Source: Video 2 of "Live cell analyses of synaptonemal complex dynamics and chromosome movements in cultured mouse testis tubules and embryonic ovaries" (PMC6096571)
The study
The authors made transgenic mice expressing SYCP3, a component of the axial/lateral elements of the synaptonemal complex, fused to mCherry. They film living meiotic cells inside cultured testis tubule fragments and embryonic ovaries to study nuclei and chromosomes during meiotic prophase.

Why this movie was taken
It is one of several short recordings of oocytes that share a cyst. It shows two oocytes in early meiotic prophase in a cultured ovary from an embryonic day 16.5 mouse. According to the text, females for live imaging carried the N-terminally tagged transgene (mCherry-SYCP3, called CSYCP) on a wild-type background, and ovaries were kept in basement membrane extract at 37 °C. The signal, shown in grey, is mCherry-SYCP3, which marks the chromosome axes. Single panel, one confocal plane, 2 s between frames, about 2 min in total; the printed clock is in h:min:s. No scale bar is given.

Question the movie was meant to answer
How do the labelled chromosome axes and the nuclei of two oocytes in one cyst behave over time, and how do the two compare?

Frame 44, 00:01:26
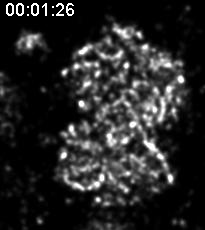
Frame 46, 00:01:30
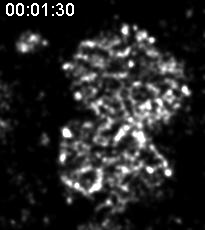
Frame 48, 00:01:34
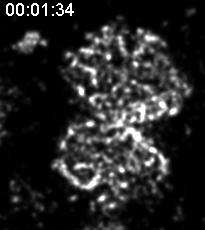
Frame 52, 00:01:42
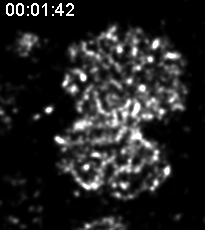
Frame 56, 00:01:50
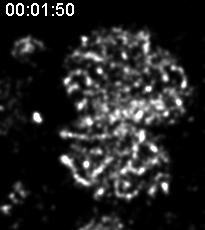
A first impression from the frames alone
Several long axes converge on a persistent bright node beside the sister nucleus. Seen: from about 1:26 a thick bright node sits at this shoulder. A long axis runs from it along the right margin, and other axes run inward from it (fork and triangle at 1:36, strands at 1:44, long rod at 1:54, fork at 1:58). The node stays in roughly the same place while the nucleus turns clockwise and back, and the far ends of the axes swing about. Bright spots also clustered at this shoulder at about 0:30-0:56. Known: attached telomeres can gather near the centrosome in a bouquet, and in zebrafish oocyte cysts the bouquet side has been linked to the cytoplasmic bridge. Inference: a local, sister-facing gathering of chromosome ends, perhaps at a microtubule-organising site, could hold this point while the rest is pulled. The notes mention a fork only in the last frame. Overlap in one plane is the main alternative.

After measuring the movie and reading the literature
Chromosome strands seem to meet near sister nucleus
In one of two linked mouse egg-cell nuclei, a bright spot with two clear chromosome strands leading to it lasts for the final 30 seconds on the side near its sister; it may be a small gathering of chromosome ends of the kind the authors describe, but neither true joining of the strands nor anchoring of the spot is shown.

In early meiosis chromosome ends attach to the nuclear envelope, are pulled along it and sometimes gather into a bouquet. The first reader saw several axes converging on a lasting node beside the sister nucleus and suggested a local anchor. The deciding tests, a z-stack with telomere, centrosome and bridge labels, cannot be run on this one-plane movie.

The bright node is real as an image feature, in 1 of 2 nuclei. It lasts from frame 45 to 60, is the brightest spot of its nucleus in 13 of 16 frames, and none of 2,904 overlapping tracks from other spots stayed as bright. A row of thick spots stood at the same shoulder in frames 20-29.

The convergence is less secure. Two lines reach the node throughout, and a weaker third runs along the sister contact. Three or more arms were counted in 12 of 16 node frames, against 99 of 289 equally bright rim spots; but 32 of 94 other bright tracks had as many arms as the node. In so crowded a nucleus, lines crossing in projection could look the same.

Anchoring is not shown. During the node's 30 s the nucleus turned only about 15 degrees net, and a carried spot would have ended about 4 px from the real end; fixed and carried cannot be separated. The site was mostly empty in between, and a bright patch in leptotene Video 1 slid round the margin.

There is a modest wider pattern. In both Video 2 nuclei about 70% of the brightest rim spots lie within 60 degrees of the sister direction, against about 41% of all rim spots. Without the contact sector, mean brightness favours the sister side in 12 of 12 comparisons, but these come from 4 nuclei of 2 cysts, and several differences are small. Overlapping light may contribute.

The source paper already reports that clusters come and go within seconds and that paired bouquets face each other, perhaps through microtubules in the bridge (Figs 5a, 6 and S6). Local hold near a stable microtubule centre is known in mouse spermatocytes, and alignment of bouquet, centrosome and bridge in zebrafish.

My reading is a small, partial gathering of ends at the sister-side rim (about 50%), with overlap in projection the main rival (about 30%). This is a new case of a known kind and of modest interest. What is new is one small node and a weak directional bias in two cysts; isolated oocytes and labelled 3D movies would test both.

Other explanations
1. Overlap in one optical section: two bivalents pass or end at different depths without meeting (about 30%). FOR: arms are about as common at many other bright spots (32 of 94 tracks; 85 of 135 inner spots); only two arms are stable; the third lies along the contact and may be the sister's. AGAINST: 30 s persistence and rank 1 in 13 of 16 frames. 
2. One bright object, such as a single bivalent's thick end or fold carried by the nucleus (about 15%). FOR: its path fits carriage as well as fixation. AGAINST: two clear arms at different angles, though a fold would also give two. 
3. Added light from two touching nuclei (about 5% for the node; more for the general bias). FOR: bias is strongest at the contact. AGAINST: the node lies beside the contact; with the contact sector removed mean sister-side rim brightness is still higher in 12 of 12 nucleus-by-period comparisons, but some differences are small (179 against 169) and these are 4 nuclei of 2 cysts, not 12 independent cases. 
4. Fixed anchor at a centrosome or bridge: an untested mechanism on top of the best explanation. AGAINST: the Video 1 patch slides round the margin; the Video 2 site empties. 
5. Clipping: 543-1035 pixels at or above 250 in every frame, so brightness ranks are compressed; it does not create the position.

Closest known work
Nearest: PMC6096571, the source (opened): same cells, facing bouquets and seconds-scale clustering. Left as new: only a description of one small lasting node in Video 2 and a measured, modest sister-side bias of bright spots in 2 cysts. 
PMC4263375 (opened in passages): live mouse spermatocytes; bouquet telomeres constrained near the MTOC, MTOC stable while chromosomes rotate. Same idea of a local hold; differs in sex, labels and absence of a cyst-partner axis. 
PMC4704784 (opened in passages): zebrafish oocytes; telomere cluster, centrosome and cytoplasmic bridge coincide. Same proposed geometry; differs in species and in having the markers. 
PMC9708067 (opened in passages): mouse cysts transfer centrosomes; the passages returned give no bouquet orientation. 
PMC13596425 (opened in passages): bouquet and rapid movements in mouse fetal oocytes; the passages returned give no sister orientation. 
Not opened: PMC9818220, PMC6336226, PMC8249907.

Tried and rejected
1. Node fixed while nucleus rotates: not demonstrated. 
2. Node carried over frames 21-60: not demonstrated; step correlation 0.07-0.23, and the greedy tracker picks different spots at different settings. 
3. Convergence as a rare feature: rejected by the brightness-matched test (61 of 420 tracks; 32 of 94 bright ones); some null tracks overlap the earlier gathering at the same site. 
4. Node stiller than its surroundings: not found (median shift 2.2 px against 2.2-4.1 elsewhere in the lower nucleus). 
5. Same object in frames 21-29 and 45-60: cannot be told at 2 s steps. 
6. Sister-side bias as contact light only: weakened, not excluded. With the contact sector removed, top-3 enrichment is small in several cases (V1 lower frames 21-40: 27% against 25%; V2 lower 41-60: 43% against 37%), and in V1 upper frames 1-20 more top spots are still on the far side (55% against 33%). 
Centres were set by hand and frames are serially correlated, so no p-values are claimed.

